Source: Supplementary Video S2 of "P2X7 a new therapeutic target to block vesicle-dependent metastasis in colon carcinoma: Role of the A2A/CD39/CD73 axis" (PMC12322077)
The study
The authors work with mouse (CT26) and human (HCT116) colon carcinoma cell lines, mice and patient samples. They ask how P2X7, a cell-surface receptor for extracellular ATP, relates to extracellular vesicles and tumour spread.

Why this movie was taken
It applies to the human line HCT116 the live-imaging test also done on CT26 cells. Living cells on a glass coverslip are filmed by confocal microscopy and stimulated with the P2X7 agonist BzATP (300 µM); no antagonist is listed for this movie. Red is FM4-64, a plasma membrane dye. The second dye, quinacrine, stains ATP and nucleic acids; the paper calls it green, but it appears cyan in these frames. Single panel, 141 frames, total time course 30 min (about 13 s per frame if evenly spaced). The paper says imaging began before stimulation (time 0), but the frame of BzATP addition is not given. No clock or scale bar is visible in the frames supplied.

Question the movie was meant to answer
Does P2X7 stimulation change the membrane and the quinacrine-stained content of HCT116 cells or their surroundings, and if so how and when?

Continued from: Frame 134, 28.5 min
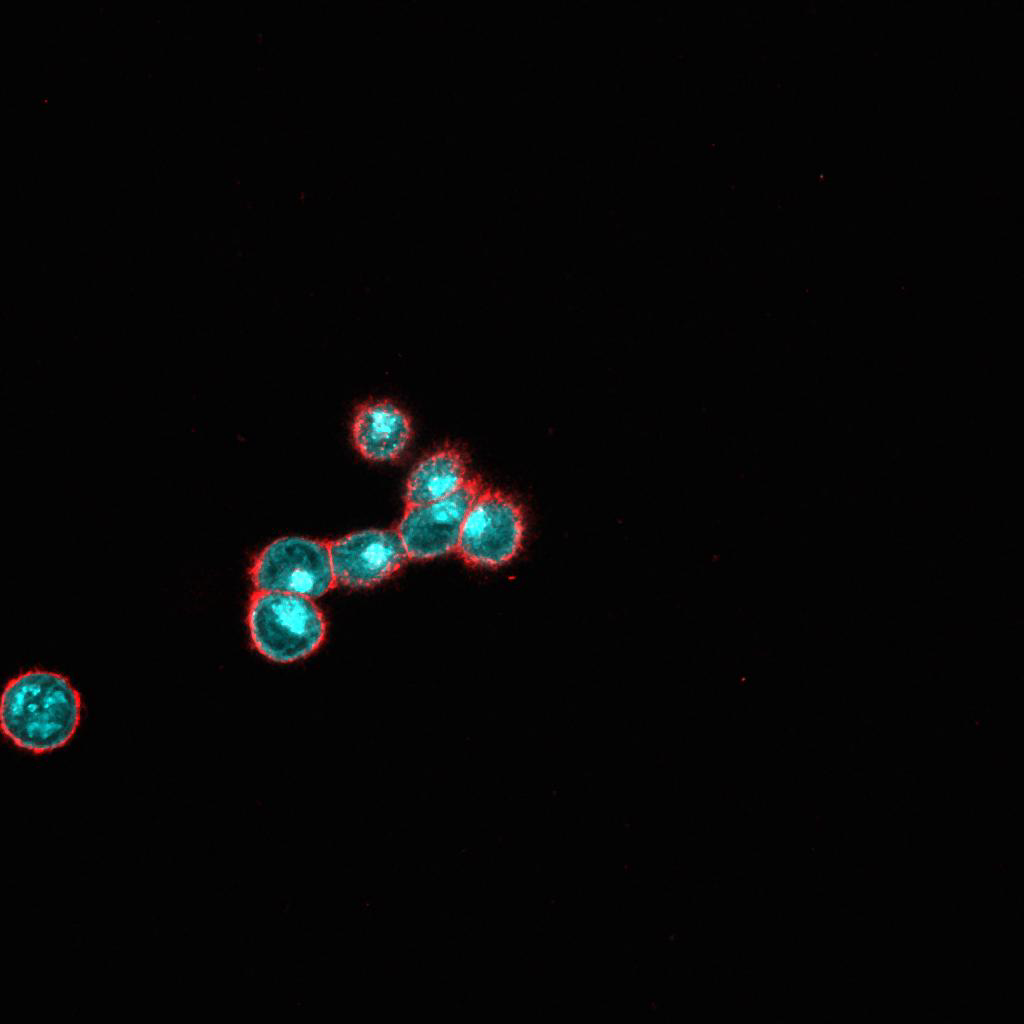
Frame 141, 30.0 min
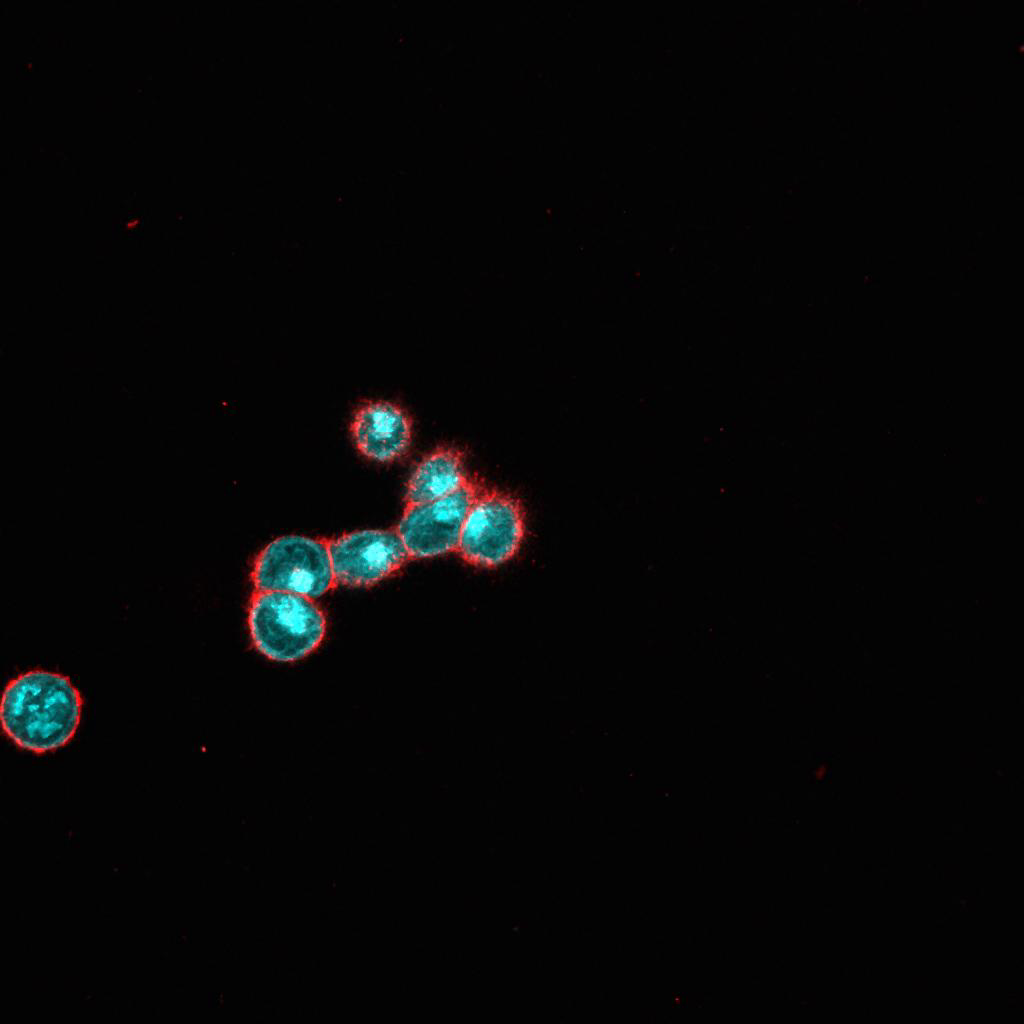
The cells end the movie in the same steady state, almost 20 min after the particles filled the medium. They remain rounded and joined without large blebs or swelling, and quinacrine stays in the granule clusters and in the raised diffuse pool. The FM4-64 fringe around the upper chain flickers but does not grow, and the dots over the small isolated cell look fewer by 30.0 min, which weakens the case for progressive endocytosis there.

The tumbling FM4-64-positive rod beside the rightmost chain cell is gone by 29.1 min, so it was at most loosely held. Other bodies without obvious quinacrine appear far from the cells at 29.8-30.0 min. They could be drifting vesicles or debris; none has a traceable origin.

Overall, two abrupt changes stand out: the drop in diffuse quinacrine at 3.2 min, and the FM4-64 redistribution near 10.3 min, after which both dyes recovered within about three minutes. Either could mark BzATP addition. Early microvesicle shedding through P2X7 could contribute to the second, but without visible budding or an antagonist control, mixing and dye aggregation remain possible. Bulk granule release and lysis find no support, though small-scale exocytosis could be missed.

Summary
HCT116 cells keep acidic stores, which trap the weak base quinacrine, behind a plasma membrane labelled by FM4-64. P2X7 opens at high extracellular ATP, passing Ca²⁺, Na⁺ and K⁺; in other tumour cells this triggers vesicle release (PMC10531279). Here the cells rest with spiky surfaces and compact stores at 0 min. At 3.2 min all cells lose 40-70% of their diffuse quinacrine in one step and part of their rim FM4-64, then recover slowly and mostly incompletely by 7.7 min. At 10.3-10.7 min FM4-64-positive particles fill the medium and the membranes lose much of their label. Between 10.9 and 13.1 min both dyes return together: surfaces first, then contacts, while diffuse quinacrine climbs back to about its level before 3.2 min. The medium is nearly clear by 16.9 min. Diffuse quinacrine then rises slowly to 30.0 min, when the cells remain joined, without large blebs or lysis.

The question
The movie answers it partly. Quinacrine content changes at 3.2 min, and membrane label and surroundings at 10.3-10.7 min; both changes reverse by about 13 min (compare 3.0, 3.2, 10.7 and 13.1 min). Either could mark BzATP addition. Particles are about 1.5 times denser near the cells, so P2X7-driven shedding could contribute, but they appear almost at once across the field and no budding is resolved; mixing or FM4-64 aggregation with BzATP explains them equally well. The stores are not released in bulk, while small-scale exocytosis could be missed.

In the companion CT26 films, with another membrane dye, diffuse quinacrine also falls within about a minute or two as quinacrine-positive specks appear, and it does so with the P2X7 antagonist present too (from about 2 min, against about 4 min without it). Such losses therefore need not report P2X7. Brightness in these films also appears rescaled between frames. With no marked addition time, vehicle or HCT116 antagonist control, the movie cannot assign any change to P2X7.

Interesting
First, diffuse quinacrine drops in one step at 3.2 min and completes its return only during the second disturbance (10.9-13.1 min), along with FM4-64. Both dyes may be following their free concentration in the medium, for example as BzATP binds these cationic dyes. Confidence in the time course is high, in the cause low. Mixing dyes with BzATP without cells, and a vehicle addition, would test this.

Second, diffuse quinacrine rises again between 16.9 and 30.0 min, while the cluster in the cell below the upper chain cell dims and breaks up. Stores may be leaking, as P2X7 does to macrophage lysosomes (PMC8863609), or uptake may continue; sections of several cells also narrow, which suggests focus drift. Confidence in the rise is moderate, in the cause low. A ratiometric lysosomal pH probe with z-stacks and a P2X7 antagonist would help.

Third, the distant isolated cell's compact cluster (0 min) becomes scattered granules and then coarse, irregular bodies (30.0 min). The stores may disperse, or quinacrine may be marking chromatin, perhaps as the cell approaches mitosis. Confidence is low, because focus could contribute. LysoTracker with H2B-mCherry and z-stacks would distinguish these. By contrast, FM4-64 overlap with the granule clusters is mostly not a lead: until 13 min it follows the brightness of empty medium, so it is probably bleed-through rather than endocytosis.

